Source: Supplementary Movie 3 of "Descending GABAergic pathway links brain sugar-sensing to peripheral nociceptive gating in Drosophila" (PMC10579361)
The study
The authors study SDGs, a small cluster of neurons in the larval brain with axons descending to the ventral nerve cord, where the nociceptive C4da sensory neurons end. They change SDG activity and test behaviour under noxious stimuli.

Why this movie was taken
It goes with a mechanical stimulation test of larvae expressing NaChBac, a bacterial sodium channel used to raise neuronal excitability chronically, in SDGs. The opening title card reads "Mechanical stimulation, +>NaChBac": the control without the GAL4 driver. Larvae with NaChBac in SDGs presumably follow; their label is not in the frames seen. Third-instar larvae on wet agarose are filmed under a microscope, without fluorescence. By the methods, a von Frey filament (45–50 mN) is pressed on mid-abdominal segments (A4–6) of a forward-crawling larva twice within 2 s. Recording was about 30 frames per second; playback speed and scale are not given.

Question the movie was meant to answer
How does a larva move after the filament touches it, and does this differ between the two genotypes?

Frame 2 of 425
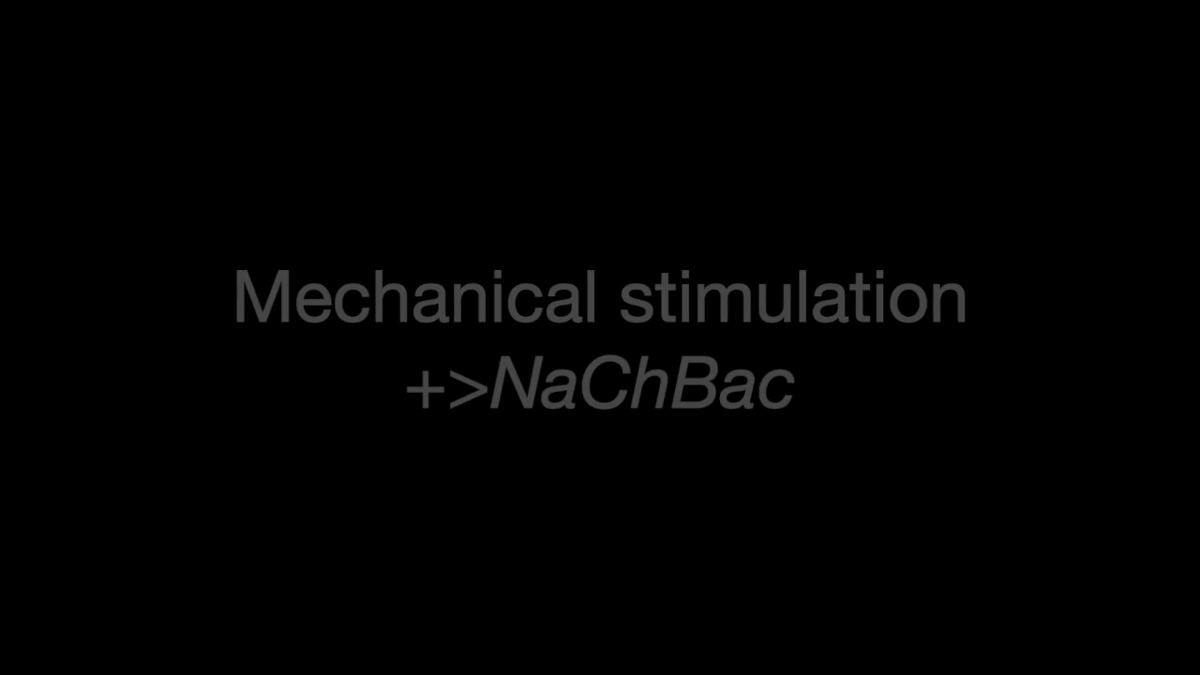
The system is the escape circuit of a third-instar *Drosophila* larva. C4da neurons tile the body wall with branched dendrites just beneath the epidermis, and, from other work, they turn harsh poking into spikes through channels such as Piezo and Pickpocket. Their axons end in the ventral nerve cord, where second-order interneurons pass the signal to premotor and motor circuits. A crawling larva normally sends waves of segmental muscle contraction from tail to head; a strong enough noxious input can replace these with C-shaped bending and corkscrew rolling, often followed by fast crawling. Gentler touch input tends to give pausing, turning or backing up, and a stiff filament probably excites touch-sensitive neurons as well.

SDGs descend from the brain to the region where C4da axons end, so they are placed to adjust how readily nociceptive input becomes escape. NaChBac, a slowly inactivating sodium channel, should make them more excitable; whether that raises or lowers escape depends on what they do to their targets.

No larva is visible yet. The title card names the control, +>NaChBac, which carries the transgene without a GAL4 driver, so its SDGs should have ordinary excitability and its response should give the baseline.

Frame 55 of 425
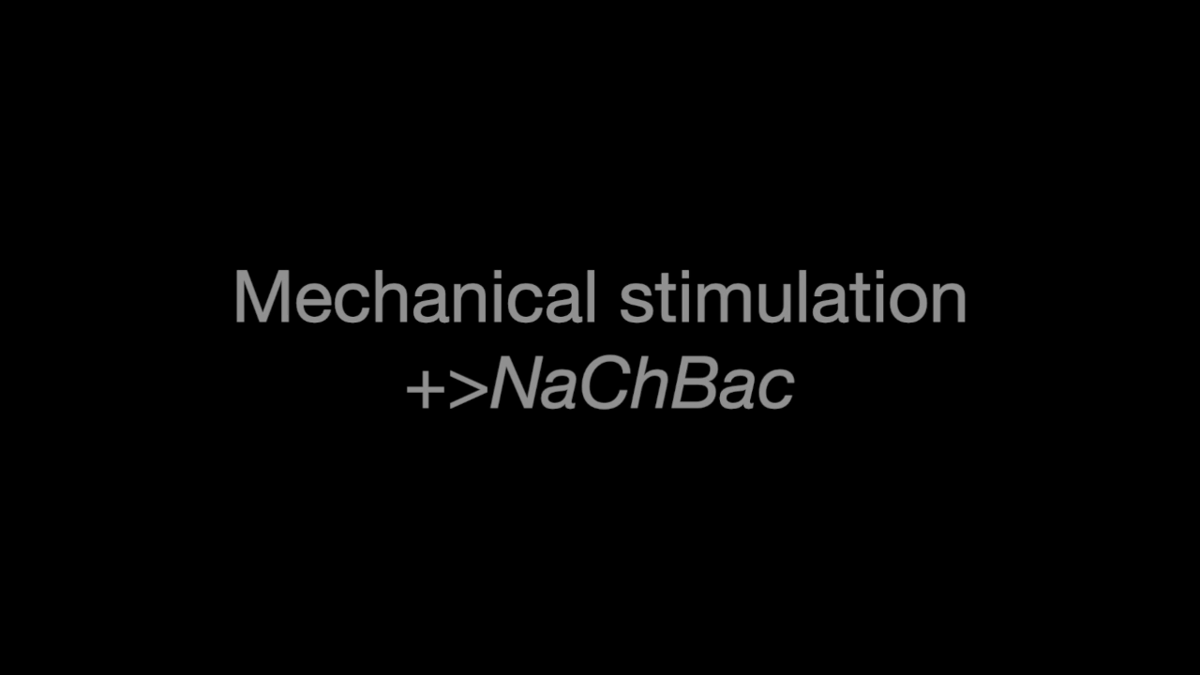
No larva has appeared yet: the control's title card is still showing and beginning to fade, so this interval says nothing about how the nociceptive circuit behaves, and the baseline remains to be seen.

When the control larva does appear, the informative moment will be the switch in motor program. Before contact, its ventral nerve cord should be producing forward peristalsis; after the filament presses A4–6, the question is whether the C4da input is strong enough to replace that rhythm with bending and rolling, or whether the larva only pauses, turns or crawls on. Because the filament is pressed twice within 2 s, the second press probably reaches a circuit still influenced by the first, so the response to each press is worth separating. A single larva can show what kind of response occurs, but not how often this genotype gives it.

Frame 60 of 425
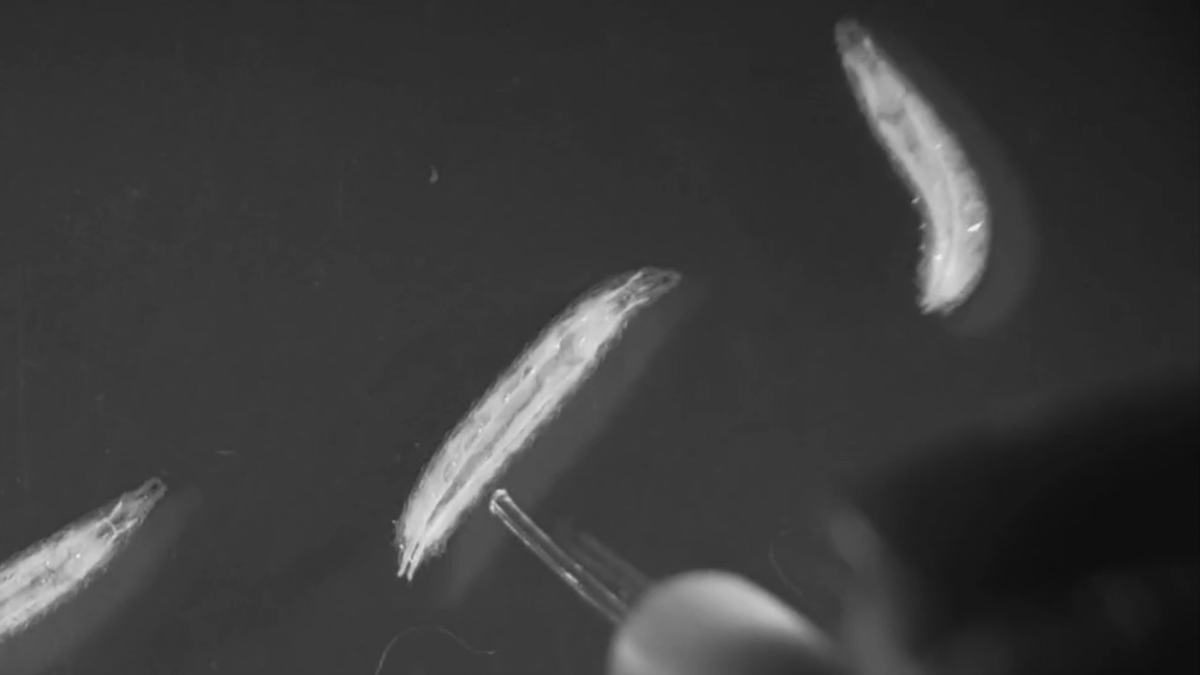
The control larva is now in view and still at its pre-stimulus baseline: its body is long and nearly straight, with no sign of the one-sided muscle contraction that makes a C-bend. The tapered head, with the mouthparts visible through the cuticle, lies opposite the paired posterior spiracles. The filament tip waits beside the rear half of the abdomen without visibly indenting the body wall, so C4da neurons there have probably not yet been strongly activated. This is the first view of the animal, so its forward peristalsis cannot be judged yet.

The two air-filled tracheal trunks running along the back show that the dorsal side is up. They give a natural marker for the response: rolling should carry them around the body, whereas turning or crawling should leave them on top. A neighbouring larva is curved with no filament near it, so bending alone is not proof of nociceptive escape; larvae also bend while steering.

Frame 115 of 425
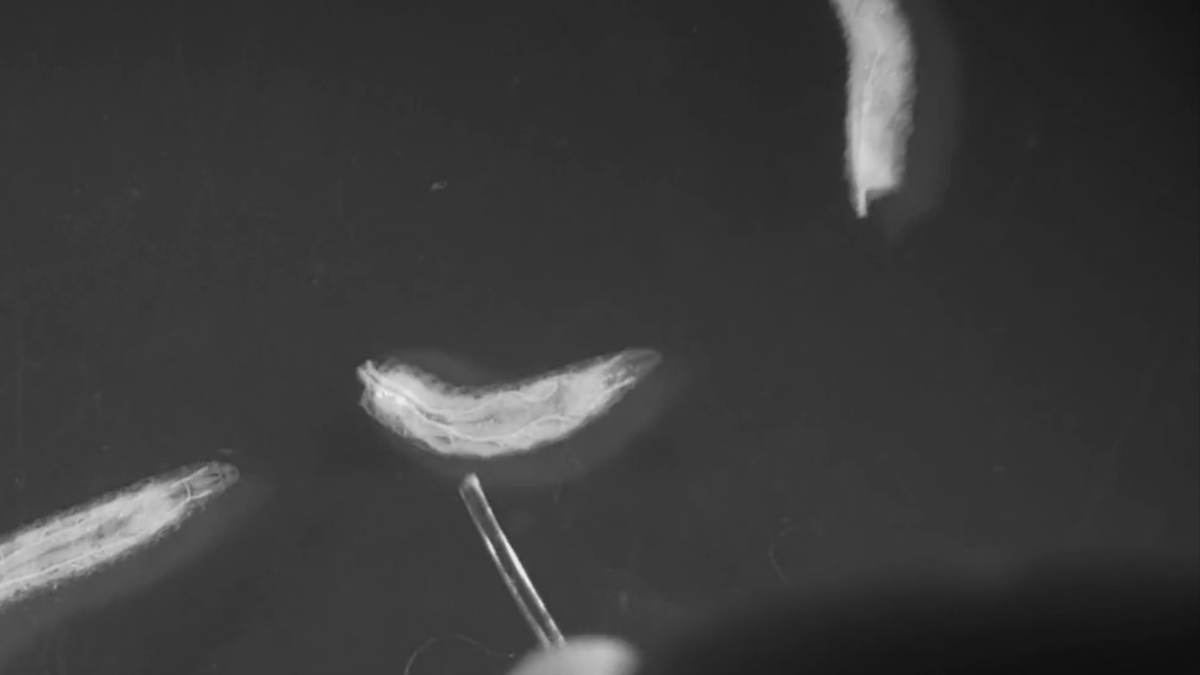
The control larva's motor program switches from crawling posture to escape: the filament presses into its rear half and folds the body around the tip, and the larva then rotates partway and bends into a C. The fold under the filament is passive, but the C-bend is active, since it tightens after the filament has withdrawn and curves away from it, with head and tail drawn together. As the filament lets go, both tracheal trunks vanish from the upper side and the body comes to lie about one and a half body widths nearer the filament; the trunks then reappear along the outer flank and return to the top as the body moves back by a similar distance. This fits rocking over and back, perhaps first dragged by the filament, better than a complete roll, although few distinct views cover the start.

In other work, C4da input recruits Basin and Goro neurons to trigger rolling [PMC5869015], and muscles contract in sequence around the body, strongest inside the C [PMC13615696]. Probably that circuit outlasts the press here. The bend is now relaxing, with both trunks visible, the head extending and the filament close again without indenting the body. Untouched neighbours move forward throughout, so the escape is specific to the poked larva.

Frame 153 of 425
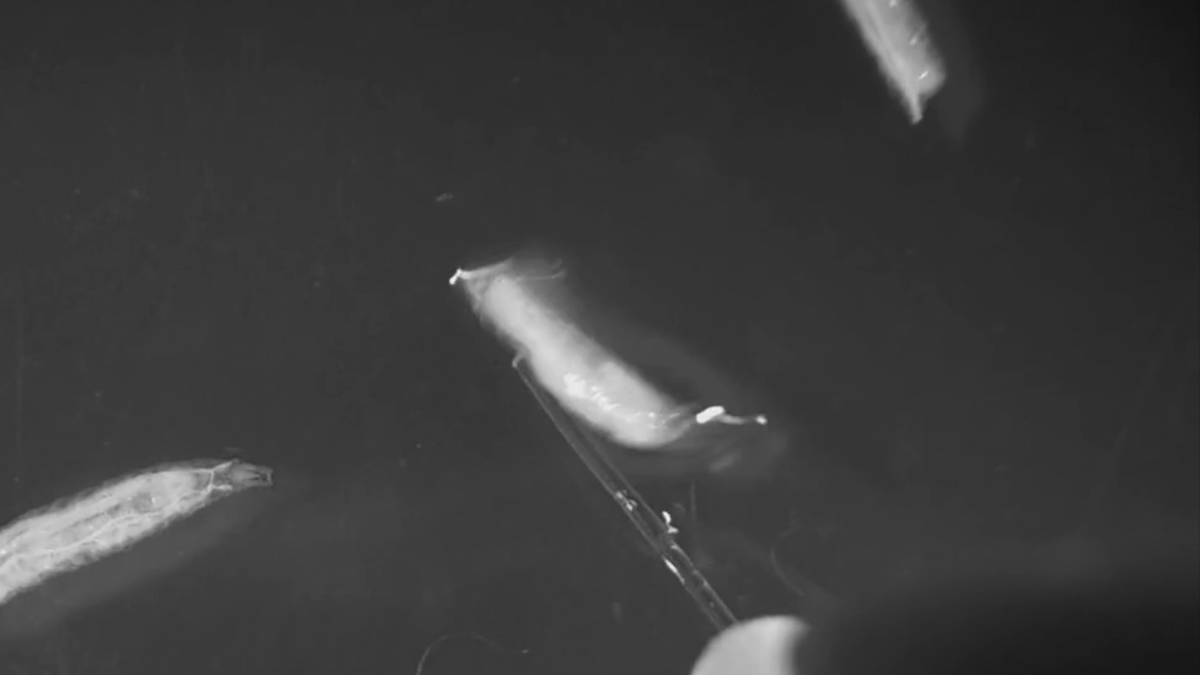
The control larva's escape circuit is engaged again rather than settling back into crawling. The larva first extends its head with both tracheal trunks on top. Then the filament tip touches its outer flank and the body blurs, partly lifts and swings by roughly 35–40° to a new heading, with the tail carried away from the filament; a flick from the tip and a fast muscle response could both contribute. Beside the nearly still tip, the head then curls away while the spiracles and one looped trunk lie along the flank facing the filament. The body has therefore tilted about its long axis, and active contraction is the likelier cause of the curl.

The filament next presses across the abdomen and furrows the body wall, probably driving C4da neurons again. Under it the head uncurls and both trunks come back to the top, so the tilt was a rocking movement rather than a turn, perhaps levelled by the filament. As the tip slides to the flank, the whole body blurs and the trunks are lost from view, so a new rotation may be starting. No forward peristalsis has resumed in this larva, whereas an untouched neighbour crawls on.

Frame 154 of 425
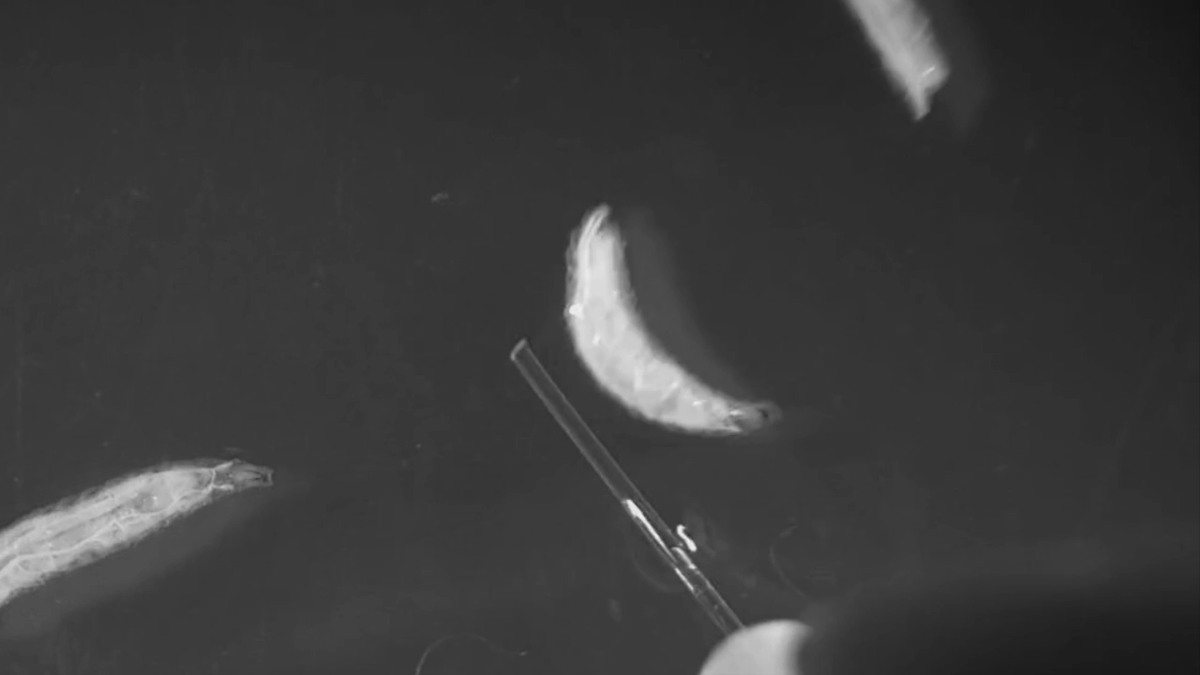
The control larva's C-bend is now clearly its own: with a clear gap between filament and body wall, it holds a smooth, still moderate C whose concave side faces away from the poked flank. The muscles on the concave side must therefore be shortened by its own motor neurons. The tail swings more than a third of a body length away from the filament between consecutive frames, while the head, mouthparts now visible, stays nearly in place. So rapid a shift may combine muscle contraction with elastic recoil as the filament lets go.

Two pale lines near the tail, probably the tracheal trunks, lie along the outer flank, and a looped trunk in the front half also lies toward the outer side. The dorsal side has thus tipped toward the filament. With the bend, this fits the start of a roll, but one frame cannot show a complete turn. Probably the Basin–Goro pathway is still driving the muscles after contact ends.

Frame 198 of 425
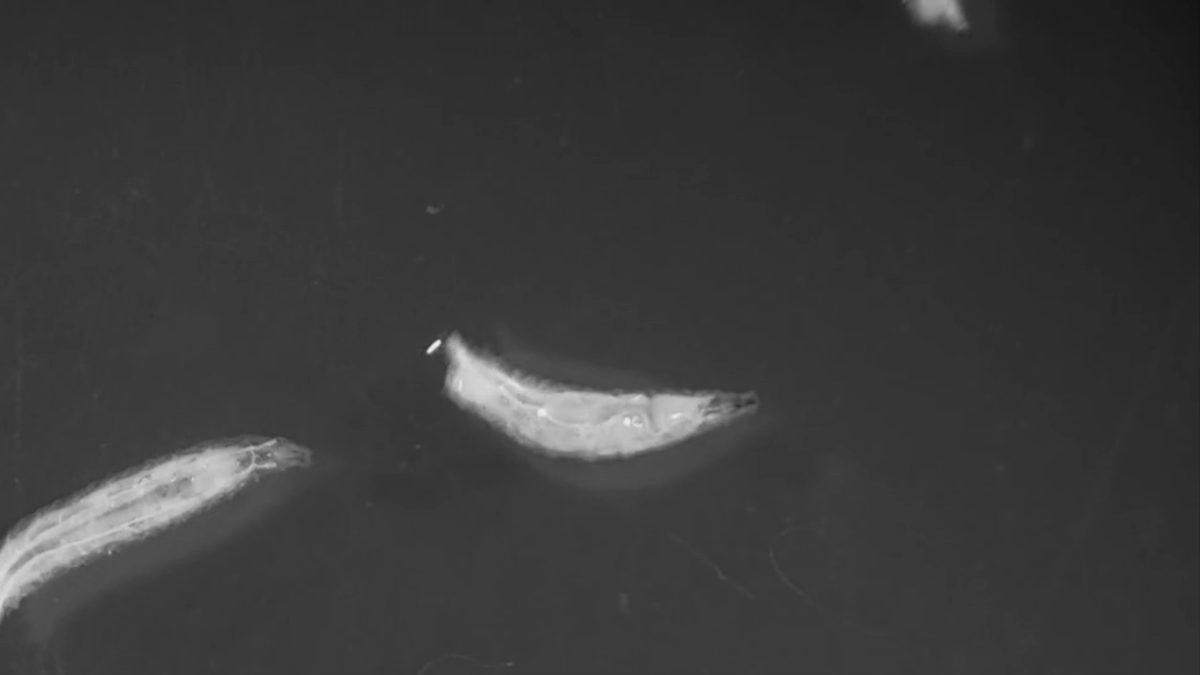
The control larva now rolls: while it holds its C, the body makes close to one full turn about its long axis. The looped trunk in its front half slides over the outer flank and disappears, no trunk is visible for about twenty frames, and a looped trunk then emerges from the concave edge and moves toward the middle of the upper side. The dorsal side must have passed underneath. Meanwhile the larva shifts toward its outer side by about a quarter of a body length, against a still dish. In other work, a wave of contraction travels around the body and peaks inside the C, turning the larva fully in about 1.6 s [PMC13615696]; at roughly 30 frames per second this turn would take about as long.

The C tightens beside the filament and is tightest once the filament has moved off, so muscle contraction and probably persistent nociceptive circuit activity sustain it. Relaxation is staggered: the head extends first, while the rear stays hooked and the rotation continues; then the tail swings out quickly. Motor drive to one-sided muscles probably falls earlier in front than behind, though tail release could also reflect loss of grip on the agarose. Forward crawling has not yet clearly resumed.

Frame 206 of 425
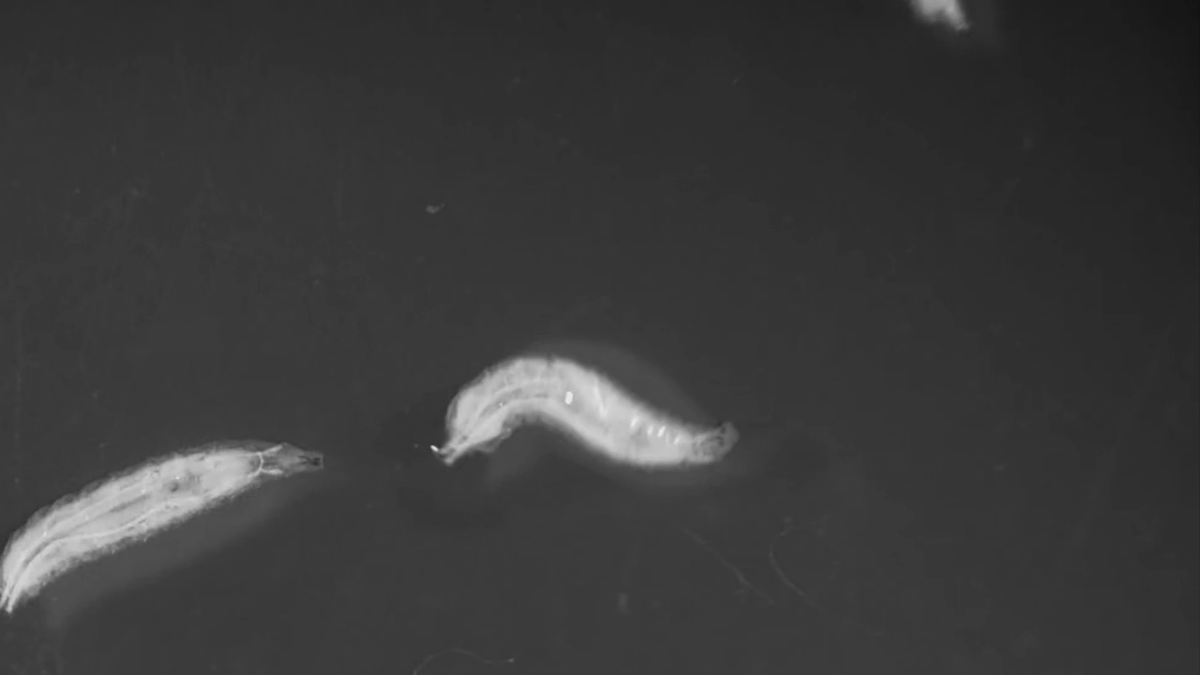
The control larva's escape has not ended: its body-wall muscles now drive a new bend toward the opposite side, with no filament in view. The tail swings across first while the front keeps its old curve, making an S; after a brief hold, the new concavity spreads into the midbody. Motor drive is therefore probably switching sides from rear to front, though elastic rebound could help the first swing.

During the hold, both tracheal trunks are visible, so the dorsal side is up again and the turn is complete. A trunk in the front half is thrown into a loop; tracheae are passive tubes, so this slack suggests that the anterior segments have shortened, and the head is then blunter. The trunks next disappear from the front and lie toward the new concave flank behind, which was the outer flank before. The body is thus turning past dorsal-up in the same sense as before, which fits continued rolling better than righting, although this extra rotation is small. The untouched neighbour inches forward, trunks straight.

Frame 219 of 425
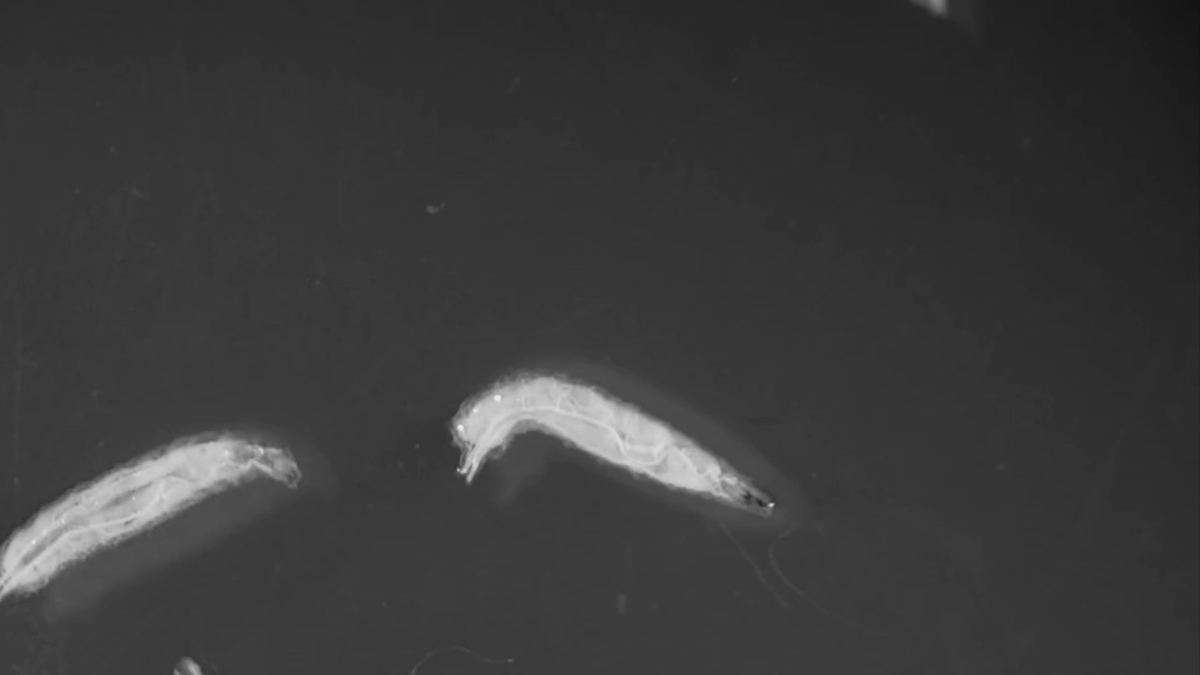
The control larva's front half is now leaving the escape posture: the second bend stops spreading, and the S unfolds as the anterior segments straighten and lengthen. The rear stays hooked, with its paired spiracles still turned into the bend, so one-sided muscle drive or grip on the agarose probably persists there.

The front also rotates. A tracheal trunk and its slack loop come into view from the concave side early on, then hold nearly the same position while the head makes small swings. Rotation that stops with a trunk on view fits partial righting better than continuing rolls, although the second trunk is not clear in front, so dorsal-up is not established.

Finally the head thrusts out, thin and pointed, exposing the dark mouthparts, and the tracheal loop flattens as that slack is taken up. This probably marks returning head extension and exploration, but no peristaltic wave is visible yet. The untouched neighbour retracts and turns its head, a reminder that head movement alone is not nociceptive.

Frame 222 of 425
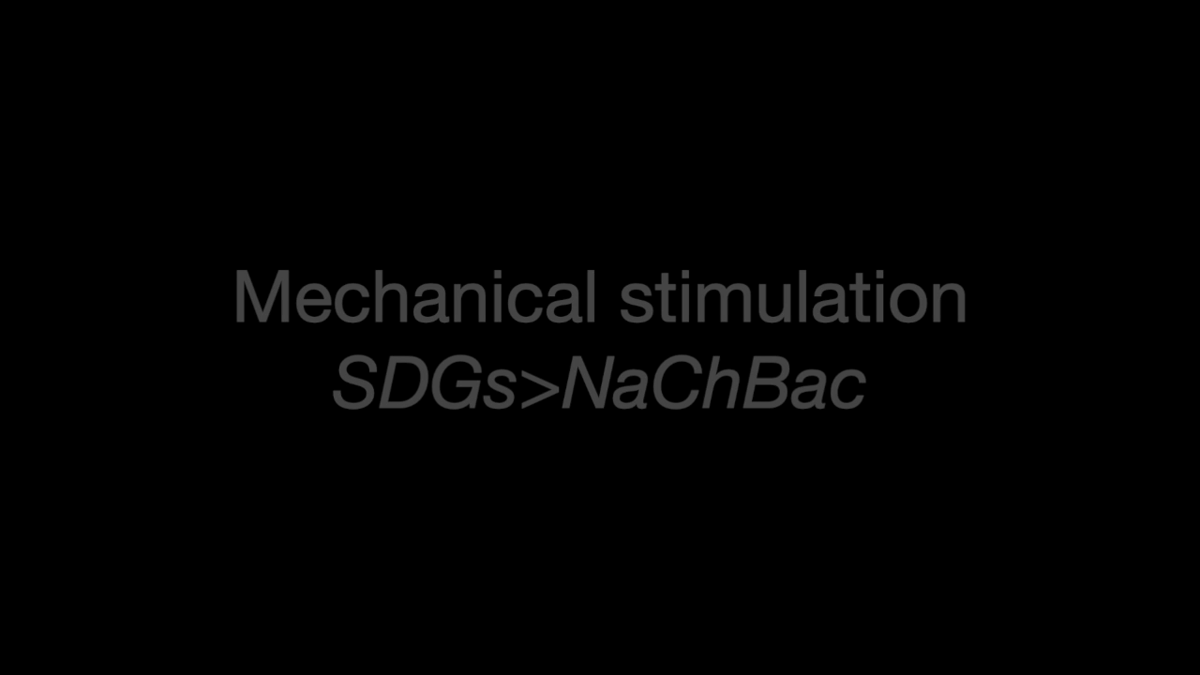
The control recording ends with that larva's rear still hooked and no forward peristalsis resumed, so the return to crawling, and any fast crawling after escape, goes unseen. Its baseline is strong C-bending that outlasts contact and switches sides, with rocking about the long axis and then about one complete roll.

The system now changes genotype: the title card names SDGs>NaChBac, in which a driver expresses the channel in SDGs, so these neurons should be chronically more excitable before any touch. No larva is visible yet. If SDGs restrain the nociceptive pathway, for example by inhibiting C4da terminals or their targets, the same press should evoke less bending and rolling; if they facilitate it, escape should be at least as vigorous. Normal crawling before contact would argue against a general motor defect, but a weak press could also mimic reduced nociception.

